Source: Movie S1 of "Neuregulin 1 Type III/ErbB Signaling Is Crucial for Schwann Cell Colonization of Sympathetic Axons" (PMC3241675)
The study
The authors culture superior cervical ganglia from mouse embryos on collagen gels with nerve growth factor (NGF, 30 ng/ml), added so that axons grow from the explant into the gel. They use time-lapse imaging, drugs and a mouse mutant to study how Schwann cells behave in these cultures and what ErbB receptor signalling does.

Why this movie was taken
It is part of the basic description of the explant assay; no inhibitor is listed for it. The ganglion comes from an E17.5 S100-GFP transgenic mouse, in which Schwann cells and their precursors express GFP (green) under the human S100 promoter. The green signal appears to be overlaid on a transmitted-light image, which shows unlabelled structures too. Single panel. Imaging starts on day 2 in vitro and runs until day 3, one frame every 10 min; 86 frames, so about 14 h. Scale bar 100 µm. No label marks the ganglion's position or individual axons.

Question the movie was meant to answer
Do the GFP-labelled cells change in position, number or shape over time in the explant culture, and if so, how?

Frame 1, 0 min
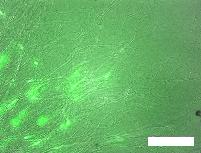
Sympathetic neurons of the superior cervical ganglion, kept alive and growing by NGF, have already sent axons into the collagen by day 2. Fine, roughly parallel fibres fan out across much of the field and thin toward the far side, so the ganglion probably lies just beyond the densest end. Schwann cells and their precursors, reported by S100-GFP, come from the same ganglion. In developing nerves, glia of this lineage migrate and divide along axons, depending on them for guidance and for survival signals such as neuregulin, which acts through ErbB2/ErbB3. With no inhibitor listed, this movie should show the baseline: whether the glia advance, multiply or change shape.

At the start the axons are ahead of the glia. GFP-positive cells are concentrated on the presumed ganglion side, while the fibres beyond them carry little distinct label. Some of these cells are elongated along the fibres, as expected of glia using axons as a track. Others are compact and rounded, about 25 µm across, and might be retracted, preparing to divide or seen out of focus. The broad, diffuse patch near the middle is too large for one compact cell and is probably several cells, or cells lying deeper in the gel. One frame cannot show movement or division, and the diffuse GFP haze makes any count a minimum.

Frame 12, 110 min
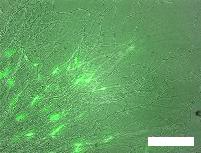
The Schwann-lineage glia are migrating along the axon tracks as individuals, each at its own pace and changing shape as it goes. The compact GFP-positive cell on the ganglion side stretches along the fibres, moves outward roughly 25-30 µm, mostly after the first 40 min, and shortens again. That cycle suggests a process extends along an axon and then the cell body is drawn after it. This cell does not split, so its roundness at the start was not a sign of imminent division. Its neighbour advances only about 10 µm, while the cell body beside that one separates and moves outward.

A pale, weakly labelled body at the outer edge of the central patch travels farthest, perhaps 70 µm, but its glial identity is uncertain. The patch now resolves into several bodies, supporting the earlier multicellular reading. More cells are distinguishable, but I see no clear division; arrivals and reduced haze could explain the increase. Axons still extend beyond most of the glia.

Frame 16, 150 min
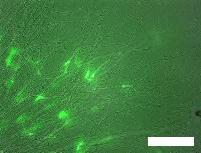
The Schwann-lineage glia keep moving outward along the axon tracks, and the pace again differs from cell to cell. The slender cell beyond the central cluster, at 110 min drawn out with a process pointing outward, advances about 45 µm, shortens as it slows, then again shows a thin leading process. The compact bright cell repeats its stretch-and-shorten cycle and gains about 20 µm. The elongated cell beside it moves up close behind it, probably because they share neighbouring axon tracks. Others nearer the ganglion hardly move, so the sheet of tissue is not simply drifting.

Glial contacts also change. Two cells nearest the ganglion come together into one elongated profile, by contact or overlap. The central cluster tightens into a forked shape, either two adjacent cells or one with two processes. I see no clear division.

The pale outer body appears to travel farther but fades, perhaps leaving focus. The last frame is darker overall, so dimming there does not indicate GFP loss.

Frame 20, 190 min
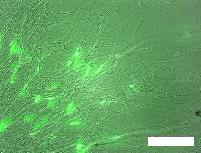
The Schwann-lineage glia continue advancing, and this interval shows that extending a process does not commit the cell body to follow at once. One cell on the ganglion side puts a thin process outward along the axons within about 10 min; by 190 min its body has rounded slightly behind its earlier position, and a bright segment lies about 25 µm ahead. That segment is probably the distal process, though a second cell or a division cannot be excluded.

The compact cell gains another 20-25 µm. Its follower now stretches along a different direction, so the two are probably on diverging axon tracks. The slender leader slows, moving about 20 µm as its front bends or branches, perhaps sampling crossing axons. The forked cluster opens into elongated profiles, favouring adjacent cells. Another GFP-positive cell arrives from the ganglion side, supporting recruitment; no division is clear.

The pale body covers nearly 70 µm, much faster than the bright glia, so its identity remains doubtful. Overall brightening prevents reading GFP increases.

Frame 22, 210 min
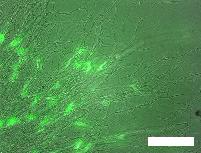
The Schwann-lineage glia are mostly re-stretching along axons, with little net advance; stretching and translocation remain separate phases. The cell that had rounded up on the ganglion side elongates within 10 min, but obliquely along the fibres instead of toward the bright segment ahead of it. That segment stays beside a neighbouring cell, so my reading of it as the first cell's distal process is now doubtful; it may belong to the neighbour. The compact cell also lengthens almost in place, probably building new axon contacts before its body moves.

The slender leader advances about 15 µm and shortens. The central cluster opens further into separate bodies, again favouring several cells.

Near the ganglion, one bright profile elongates by 200 min and resolves into two bodies about 20-25 µm apart by 210 min. Division is possible, but overlapping cells separating is equally plausible without visible mitotic rounding or cleavage. Another cell moves outward there, with GFP signal behind it, consistent with continuing recruitment. The pale outer body fades from view.

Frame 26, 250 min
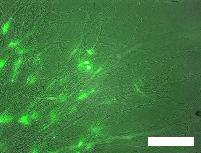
The Schwann-lineage glia have returned to net outward movement, while the central cluster stays in place, so migration comes in individual bouts instead of as one advancing front. The most active bright cell between the ganglion side and the cluster moves about 40 µm, near 1 µm/min. It stays compact until 230 min, then puts out a tapered leading process while its body keeps advancing, so translocation and extension can overlap more than I suggested earlier.

A neighbour moves roughly 20 µm along a different direction, drawing out a thin trailing process that is shorter by 250 min. This probably reflects rear adhesions to axons releasing after the body has moved. Nearer the ganglion, one cell stretches, shifts outward, and rounds again; another advances about 25 µm and closes on a slower cell ahead.

GFP-positive cells newly enter from the ganglion side, so recruitment explains at least some of the increase. The rounded profiles show no clear division.

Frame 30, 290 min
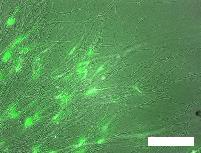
The Schwann-lineage glia keep advancing in staggered bouts, and this interval shows the rear half of the cycle. The cell with the trailing process still has it stretched out at 260 min, then pulls it in and becomes compact by 280 min with almost no body advance. Rear retraction can therefore lag behind translocation, probably as adhesions to axons release and actomyosin contracts.

The most active bright cell slows to about 20 µm in 40 min while a long thin process extends ahead of it. Near the ganglion, one cell rounds up after moving about 15 µm, keeping a faint streak in front. Another lengthens along the fibres, and a third advances roughly 20 µm. Along the lower axon bundle, a cell moves about 25 µm away from a nearly stationary neighbour.

The slender leader stalls: its processes branch and reorient at 260-270 min without progress, consistent with sampling crossing axons. The central cluster loosens in place. I see no clear division.

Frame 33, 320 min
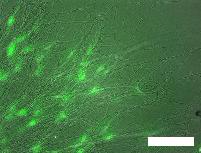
The Schwann-lineage glia keep advancing in separate bouts. The fastest movers are now on the ganglion side and the lower axon bundle, while cells farthest out are stalled. Near the ganglion, one cell contracts its spread shape into a compact body and shifts outward about 18 µm, mostly after 300 min. A weaker GFP-positive cell enters behind it, so recruitment continues. On the lower bundle, the front cell gains about 20 µm, again outpacing its neighbour.

Another cell moves about 15 µm and stretches until it abuts the elongated cell ahead, possibly forming a short glial chain on shared axons. The previously most active bright cell slows to about 5 µm, and the branched leader still makes no progress. Pausing may reflect adhesion or sampling of crossing axons.

The central cluster opens into a line of profiles along the fibres, with its brightest body toward the rear, further supporting several cells. Nearer the ganglion, a diffuse profile resolves into two bodies about 25 µm apart; without visible rounding or cleavage, separation of overlapping cells is as plausible as division. Overall darkening precludes reading GFP loss.

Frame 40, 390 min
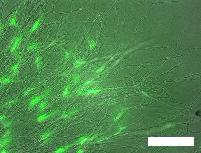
The Schwann-lineage glia resume outward migration across most of the outgrowth, while the neighbour on the lower axon bundle hardly moves. The short chain I proposed near the ganglion was only a brief contact: its front cell leaves between 340 and 360 min, advances about 40 µm along the axons and pauses, while the rear cell rounds, re-elongates and moves little. Such contact need not couple glia; each probably follows its own adhesions to axons.

The stalled, branched leader resolves into one slender profile and gains about 20 µm, consistent with choosing a path after sampling. On the lower bundle, the front cell advances about 30 µm as its companion diverges along other axons. A pale body moves farther out there, but may not be glial.

The bright rear cell of the central cluster appears to spread into a thin profile beside a lengthening neighbour. More GFP-positive cells arrive from the ganglion side; I see no clear division.

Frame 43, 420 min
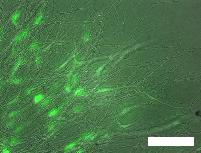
Schwann-lineage glia keep migrating, and one near the ganglion now rounds up in a way that makes it the best candidate so far for entering mitosis. It is elongated at 390 min, looks hollowed or irregular at 400 min, then becomes compact by 410 min and about 20 µm across by 420 min, with little displacement. Its GFP signal intensifies while the field darkens, probably because rounding thickens the cell rather than because expression rises. Retraction between migratory bouts remains possible; only a split would show division.

In the central cluster, one long bright profile resolves into a compact rear body and a slender front cell that advances about 30 µm along the axons. Separation of overlapping cells is likelier than division, as no rounded parent was seen.

Elsewhere, the glial cell beside the rounded one gains roughly 25 µm. On the lower bundle the previously slow rear cell advances about 20 µm, so its pause was temporary. The slender leader also keeps going: drawn out very thin beyond the point where the fibres bend, it gains just under 20 µm, so the path it chose after its long stall has held.

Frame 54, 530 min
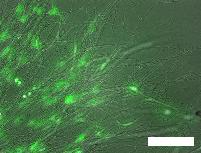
Schwann-lineage glia begin to divide on the axons. Near the ganglion, a compact bright body at 500 min becomes two touching bodies at 510 min, lies as a pair about 11 µm apart at 520 min, and loses that form to a broad, elongated profile by 530 min. Rounding, splitting and respreading favour mitosis over apoptosis. Another cell there, elongated at 440 min, rounds to about 14 µm by 460 min, stays round for an hour and gives way to two bodies by 530 min. A third round body at 520 min is paired at 530 min. These last two are probable divisions, pending respreading. The cell that rounded at 420 min stretches by 430 min, and bodies then lie on both sides of its site; a neighbour and an arriving cell leave division undecided.

The slender cell that left the central cluster advances about 60 µm to the fibre bend by 480 min, near 1 µm/min, branches there and becomes compact by 530 min. The earlier leader, just past the bend, slides about 20 µm back toward it by 480-490 min and then moves outward again. Meeting the arriving cell may turn it around, but contact is only a guess. Farther out, the glial cell that diverged from the lower bundle runs about 90 µm outward and is rounded by 530 min. The bright cell behind the former central cluster gains roughly 45 µm, stretching and then shortening.

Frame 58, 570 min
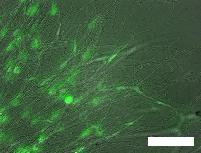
Schwann-lineage glia now divide on the outer axons as well. The slender cell that had compacted at the fibre bend rounds up by 540 min, splits into two bright bodies about 12 µm apart at 550 min, and gives way to elongated profiles along the same fibres by 560-570 min, one of them lying back toward the ganglion. Rounding, splitting and respreading within about 40 min fits mitosis and argues against apoptosis; its compaction at 530 min was probably the start of mitotic rounding. The earlier leader, already beyond the bend, takes no part in this and advances about 20 µm outward.

Farther out, the glial cell that came from the lower bundle becomes two at 540 min, about 17 µm apart by 550 min, then loses its rounded form. It looks pale here, but it can be followed back to the GFP-labelled cells nearer the ganglion, so this is probably a second Schwann-lineage division. One of its daughters appears to move about 20 µm back toward the ganglion by 570 min.

The pair near the ganglion flattens into a streak by 540-550 min, favouring daughters over apoptotic fragments; the nearby beads also fade. The bright cell behind the former central cluster rounds sharply at 570 min, to about 18 µm, after staying nearly in place: a new mitotic candidate, though retraction remains possible.

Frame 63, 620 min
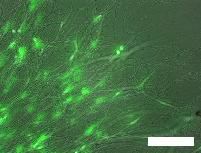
The Schwann-lineage glia continue dividing along the axons, and the 570 min candidate proves mitotic. The rounded cell becomes two-lobed by 580 min, and bodies spread apart amid its neighbours by 600-620 min. Crowding prevents certain daughter tracking, but rounding followed by cleavage and respreading argues against simple retraction.

A second clear case follows on the outer axon bundle. A slender migrating glial cell advances roughly 20 µm, shortens from 590 min, rounds by 600 min, becomes two-lobed by 610 min and forms two bright bodies about 13 µm apart by 620 min. Migration and division therefore alternate within one cell, probably because rounding requires it to withdraw its adhesions temporarily. Near the ganglion, a pale round body appears at 600 min and is paired by 610 min, probably another division; confirmed glial daughters also look pale when small and bright, so its pallor does not argue against a glial identity.

Daughters of the earlier divisions part company. At the fibre bend, one profile projects along a new branch while another lies back toward the ganglion; the earlier leader sits farther out on the original fibres. One daughter of the distal division appears to travel about 60 µm more toward the ganglion, near 1.2 µm/min, as a faint elongated body. Proliferation thus supplies glia to the outgrowth alongside recruitment, and new cells can spread both ways.

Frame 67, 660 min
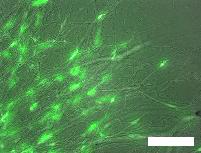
Schwann-lineage daughters resume migrating soon after division. On the outer axon bundle, the paired bodies respread by 630-640 min and lie about 25-30 µm apart by 660 min, confirming that mitosis. At the fibre bend, the glial cell on the new branch, probably a daughter of the cell that divided there, advances about 60 µm in 40 min, near 1.5 µm/min. It then shortens and brightens, probably retracting between bouts, since another mitosis so soon is unlikely. The earlier leader, ahead of it on the original fibres, gains only about 15 µm, so the two behave independently.

Nearer the ganglion, another cell rounds to about 12 µm at 650 min and looks two-lobed at 660 min: a probable new division, pending respreading.

Movement is not strictly outward. The daughter returning from the distal division appears to slide about 30 µm closer to the ganglion by 650 min, more than 100 µm from where it was born. One cell below the former central cluster also appears to slide about 30 µm back, mostly by 640 min, ending beside a neighbour, though crowding makes that track uncertain. Axons probably constrain the path more than the direction.

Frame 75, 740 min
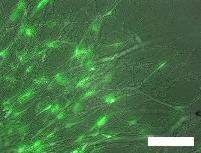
The outgrowth keeps gaining Schwann-lineage cells by division while the farthest glia mostly pause. Along the lower axon bundle, a pale cell rounds by 690 min, becomes two bodies about 11 µm apart at 710 min, and they lose their rounded form by 730 min. This is a clear division and probably a glial one, since confirmed glial daughters look similarly pale at this stage. A pale body farther out also rounds at 710 min, then re-elongates without a clear split.

Near the ganglion, a bright cell rounds to about 16 µm at 690 min and respreads by 700-710 min, so retraction is as likely as mitosis. The 660 min candidate flattens by 670 min, but no daughters can be followed. Beyond the cluster, an elongated cell rounds by 730 min and stays compact, a new mitotic candidate.

On the new branch beyond the fibre bend, the probable daughter re-stretches without advancing; the earlier leader on the original fibres gains about 20 µm as its front broadens. Another bright cell stretches, then advances roughly 23 µm.

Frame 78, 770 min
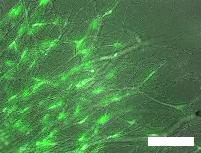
Schwann-lineage glia move both ways along the axons, with rounded cells stretching out again as they resume migration. The clearest reversal is on the new branch beyond the fibre bend: the probable daughter that ran out along it by 660 min slides about 30 µm back toward the bend, mostly after 750 min, while a thin process stays extended outward behind it. One cell thus travels the same track in both directions, good evidence that axons set the path more than the direction; the process probably keeps its distal adhesions as the body is drawn back. The earlier leader on the other branch stays in place.

The 740 min mitotic candidate elongates from 750 min into a profile about 70 µm long, without visible cleavage. Retraction between bouts is now likelier, though daughters aligned along one axon could look similar.

Nearer the ganglion, one cell rounds at 750 min, widens by 760 min and respreads by 770 min, while a bilobed profile opens into two along the fibres. Either could be division, but neither shows clear daughters. Another bright cell there stretches and advances about 25 µm.

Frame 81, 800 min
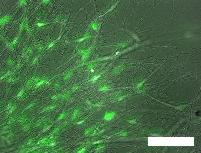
Schwann-lineage glia keep moving both ways along the axons, and the reversing cell now gets back to the fibre bend. It slides nearly 30 µm toward the ganglion, mostly by 780 min, then stops as a compact body with short processes along more than one fibre. It may be sampling the junction before choosing a track. The thin line left outward along its old path could be the axon itself, so my earlier reading of a glial process held by distal adhesions is less certain. Its counterpart on the other branch still stays put.

Behind them, one bright cell advances about 25 µm and shortens, while the glial cell ahead gains about 13 µm, so outward migration continues alongside the reversal. The brightest cell stretches forward until 790 min, then its front draws back and it becomes compact by 800 min. Another near the upper axon bundle rounds to about 17 µm by 790 min. Both are candidates for mitosis, but retraction between bouts is equally plausible; neither has split.

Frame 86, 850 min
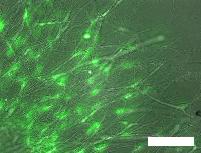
The Schwann-lineage glia end the movie in a burst of division. A slender cell on the upper axon bundle rounds by 810 min, becomes two bodies about 13 µm apart at 830 min, and respreads along the bundle by 840-850 min. A compact cell nearer the ganglion splits at 840 min and re-stretches within 10 min. A third, below the fibre bend, rounds at 830 min, pairs at 840 min and has lost that form by 850 min.

The brightest cell at 800 min was probably mitotic too: it opens into two bodies by 820 min, which appear to move in opposite directions, ending about 70 µm apart, though crowding makes the ganglionward one uncertain. The upper candidate instead re-stretches without a clear split, while a rounded cell nearby stays intact.

The reversing cell thins along its fibres at the bend. A pale distal body draws back about 60 µm, perhaps a retracting process or bundle tip. Overall, position, number and shape all change: the glia migrate in both directions along axons, round up to divide, then re-stretch.

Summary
Sympathetic neurons grow axons into the collagen under NGF, and Schwann-lineage glia, reported by S100-GFP, use these axons as tracks. At 0 min the axons lie ahead of most of the glia. From 0 to about 420 min the glia spread outward individually, in bouts of up to about 1 µm/min. They typically extend a process, move the cell body, shorten and pause, though these phases can overlap. More GFP-positive cells arrive from the presumed ganglion side.

Division becomes clear from 500-550 min, when a cell near the ganglion and then a slender cell at the fibre bend round, split and respread. A distal cell, traceable to GFP-labelled glia nearer the ganglion, also splits at 540 min. Further divisions follow at about 580, 620 and 710 min, and in a burst at 820-840 min. The first leader, already past the bend, reverses briefly (430-490 min) and then moves on. A probable daughter from the bend runs out along a new branch by 660 min and slides back from 750 to 800 min. A daughter of the distal cell appears to return more than 100 µm toward the ganglion (550-650 min). By 850 min many elongated glia occupy outgrowth that held few at the start. In other work, axonal neuregulin acting through ErbB2/ErbB3 supports such glia (PMC3445819); this movie does not test that signal.

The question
Yes, all three change. Position: glia migrate along axons, mostly outward (0-420 min), with reversals (430-490, 550-650 and 750-800 min). Shape: cells cycle between elongated and compact, rounding both between migratory bouts and for division. Number: visible GFP-positive cells increase through arrival (250 and 320 min) and division (500-570, 570-640, 690-730 and 810-850 min).

The movie answers clearly for position and shape, but only partly for number. Early haze, focus, brightness changes and crowding prevent a reliable count or the separation of division from recruitment. Without an inhibitor comparison, it cannot show what drives these behaviours.

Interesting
1. Glia divide along the axon tracks and soon migrate again. The cell at the fibre bend (480-660 min) and the outer-bundle cell (570-660 min) show migrating cells pausing to divide, so glia far out can add to colonisation without waiting for recruits. In the same explant assay, blocking proliferation from the start left hardly any glia on the axons (PMC3445819). I am confident about the sequence, less so about daughter identities. Sparse nuclear labelling with a mitotic reporter would test it.

2. Clear divisions cluster after 500 min. Longer axon contact or culture age might promote cycling, but better visibility or chance could explain this in one explant. My confidence is low. EdU pulses at several times, with and without ErbB inhibition, would help.

3. Glia reverse on their tracks: the leader near the bend, a distal daughter, and the new-branch cell, which returns to the bend and stops with processes along more than one fibre (750-800 min). Axons may guide the path without fixing direction, and junctions may be sampling sites. I am fairly sure of the new-branch reversal, less so of the other two; sampling is a guess. Labelled axons, patterned branches and local neuregulin would test it.

